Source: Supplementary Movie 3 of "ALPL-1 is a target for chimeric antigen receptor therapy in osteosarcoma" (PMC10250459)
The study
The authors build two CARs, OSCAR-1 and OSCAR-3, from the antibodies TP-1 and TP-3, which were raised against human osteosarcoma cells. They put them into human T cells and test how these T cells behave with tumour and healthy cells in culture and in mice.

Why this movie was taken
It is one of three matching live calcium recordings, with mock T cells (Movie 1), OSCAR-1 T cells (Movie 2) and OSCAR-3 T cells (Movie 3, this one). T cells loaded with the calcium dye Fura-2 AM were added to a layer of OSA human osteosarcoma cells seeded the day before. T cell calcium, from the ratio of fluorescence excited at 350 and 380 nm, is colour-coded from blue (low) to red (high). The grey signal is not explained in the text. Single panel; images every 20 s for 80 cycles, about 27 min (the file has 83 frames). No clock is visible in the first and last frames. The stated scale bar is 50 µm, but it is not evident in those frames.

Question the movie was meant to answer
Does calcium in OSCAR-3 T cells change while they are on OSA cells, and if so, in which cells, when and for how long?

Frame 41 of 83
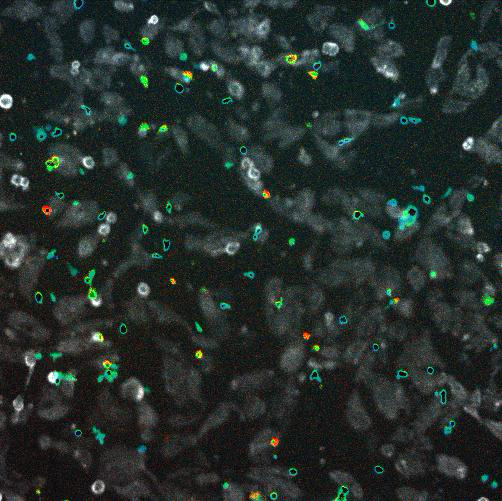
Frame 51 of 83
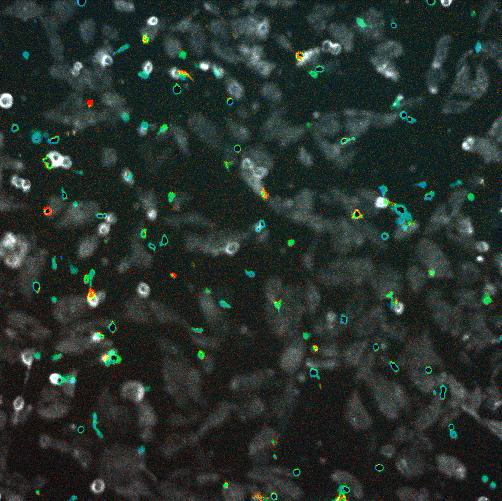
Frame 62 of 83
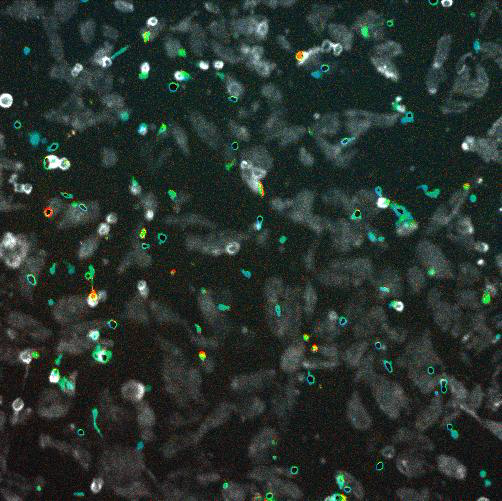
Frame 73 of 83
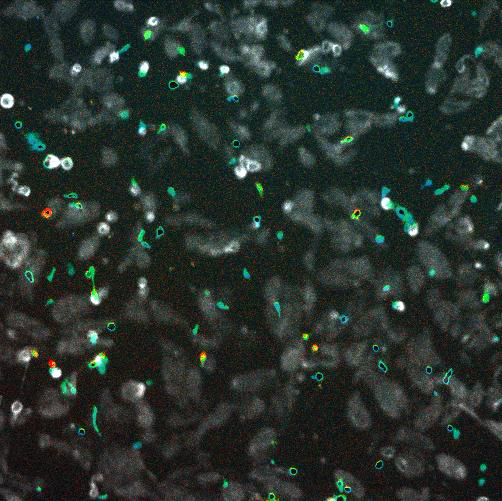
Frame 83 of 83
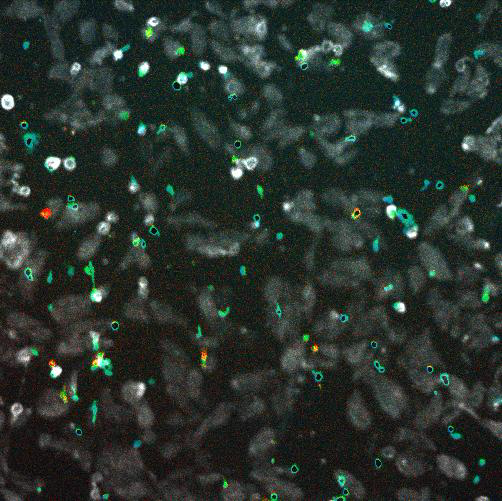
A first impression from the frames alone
A thin T cell tether joins a high-calcium end on the tumour body to a low-to-intermediate end that stays separate. The pair starts as two touching T cell bodies. From about frame 47 a thin ratio-coded stalk stretches between the upper body and the part on the condensed OSA cell, and it persists to the end. In frames 50-64 the stalk and the tumour-side part are high while the upper body stays low to intermediate; by about frame 68-73 the high part has fallen too. Free calcium should even out within seconds inside one compact cell, so this is either two T cells tied by a membrane tether without calcium sharing, or one T cell whose narrow neck, or local influx at the contact, keeps two compartments apart. The stalk may have been drawn out as the tumour cell contracted. The notes give this contact's calcium plateau but not the tether or its gradient.

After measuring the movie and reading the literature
A stretched tail between independently signalling T cells
In one cell group, a T cell with high calcium on a shrinking tumour cell stays joined by a thin tail to a neighbouring T cell region whose calcium stays low, most simply because they are two separate cells that touched early and then moved apart.

What could not be tested comes first. The movie has no membrane label, no raw 350 and 380 nm images and no test of cytoplasmic continuity. Whether the two ends belong to two cells is therefore inferred, from one group plus one comparison pair.

The stalk itself is real. It tapers from about frame 36, has a neck of 2-4 pixels from frame 41 and is seen to frame 83. Its colour stands well above empty background and is green or orange, not grey, so it is most likely dye-loaded T cell material. During frames 45-67 the tumour-side body reads 0.53 on a red-to-green index and the upper body 0.13; later the tumour-side body falls. At frames 65-70 the neck is close to the detection limit, so an unbroken strand is not shown.

Three details change the meaning. The group has three T cell bodies by eye, not two. The stalk is not uniformly high: its upper half matches the upper body and its lower half the tumour-side body. Most telling, the calcium difference does not arise with the stalk. At frames 7-10 one body turned yellow and red while touching neighbours stayed green, and the contrast held for about thirty frames before a neck formed.

The simplest reading is two T cells that touched and moved apart, leaving a tail or tether, about 80% likely. While the stalk first lengthened, the bright tumour body barely moved and the upper tip climbed nine pixels, so the upper cell's movement is the better candidate for the pull. One further pair in the movie, with similar colours, came apart by frame 58. The named pair never did.

Some measurements weaken the case. The upper body's index was raised at frames 10-13, the round neighbour's index is noisy, and the lack of correlation between ends says little because the index is near its floor in green cells. My registration test missed a fringe visible in Movie 2. The gradient inside the high body is confounded by grey overlap and is not used. One cell with two compartments, or an open but resistive tube, remains possible.

Movies 1 and 2 gave no convincing equivalent, 0 of 2, in an insensitive search. The paper's text and Fig. 2h-i report averages and responder fractions, with no tether. The nearest work opened describes nanotubes left as immune cells separate. This is a small, ordinary case in a new setting, without evidence of a special barrier to calcium.

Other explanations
1. One T cell with a narrow neck keeping two calcium compartments (about 10%). For: coloured strand in many frames; named pair never separates. Against: the difference precedes the neck; each end is cell-sized; the one comparison pair separated. Not tested directly.
2. Two cells with an open nanotube but too little flow to equalise calcium (about 7%). For: the pixels cannot exclude it. Against: nothing requires continuity; the neck fades at f65-70.
3. Display artefact (about 3% for the H/U difference; much more likely for the fine gradient). For: dim 2-4 px neck; black cores in some T cells; grey from the bright body overlaps H's lower end and could explain red-top, green-bottom within H (top 0.61, bottom 0.47). Against: no consistent top-bottom tint over 1281 T cell outlines (repeated cells across frames) at f46-67 (mean 0.004, sd 0.097). That test missed the visible fringe in Movie 2 frame 1, so it failed its own positive control and cannot rule out offsets; local fringes are visible in a check. H's 0.14 difference is only about 1.5 sd and is not counted. A pixel offset cannot easily make whole bodies differ for 50 frames.
4. Stalk is tumour membrane or grey bleed-through. Against: its signal is chromatic green, not grey (R 0, G 102, B 37 at f47-52).

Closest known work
Nearest opened: PMC3480409 (passages), NK cell nanotubes. Its introduction says nanotubes connect a variety of immune cells including T cells, and may transmit calcium fluxes; its discussion links cell separation to more nanotubes. Same: thin tether left as immune cells part. Differs: NK-target pairs; no calcium contrast across the tether in the passages read.
PMC7869423 (passages): review of immune nanotubes, citing Sowinski 2008 on nanotubes physically connecting T cells over long distances (primary paper not opened; my memory that calcium does not readily cross them is only a lead).
PMC8410835 (passages): Fura2-labelled CTLs, and several CTLs on one tumour cell. Same: individual T cell calcium at tumour contacts. Differs: no tether in the passages read.
PMC12955994 (passages): CAR T cell calcium on tumour monolayers; no tether in the passages read.
Left as new: one example of a tether between CAR T cell bodies with unequal calcium on a tumour layer. That is a new setting, not a new principle.

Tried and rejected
Global 350/380 misregistration: no consistent tint in f46-67, but the index also missed the fringe visible in Movie 2 frame 1, so this test is not decisive. Automatic stalk search across movies: too insensitive to count as absence. H/U correlation: uninformative, because the index is near its floor in U. Gradient inside H: not used, since grey overlay confounds its lower end. Tumour contraction as the main pull before f65: not supported. From f71 to f83 the bright body moves up, y 300 to 296, towards the upper cells.

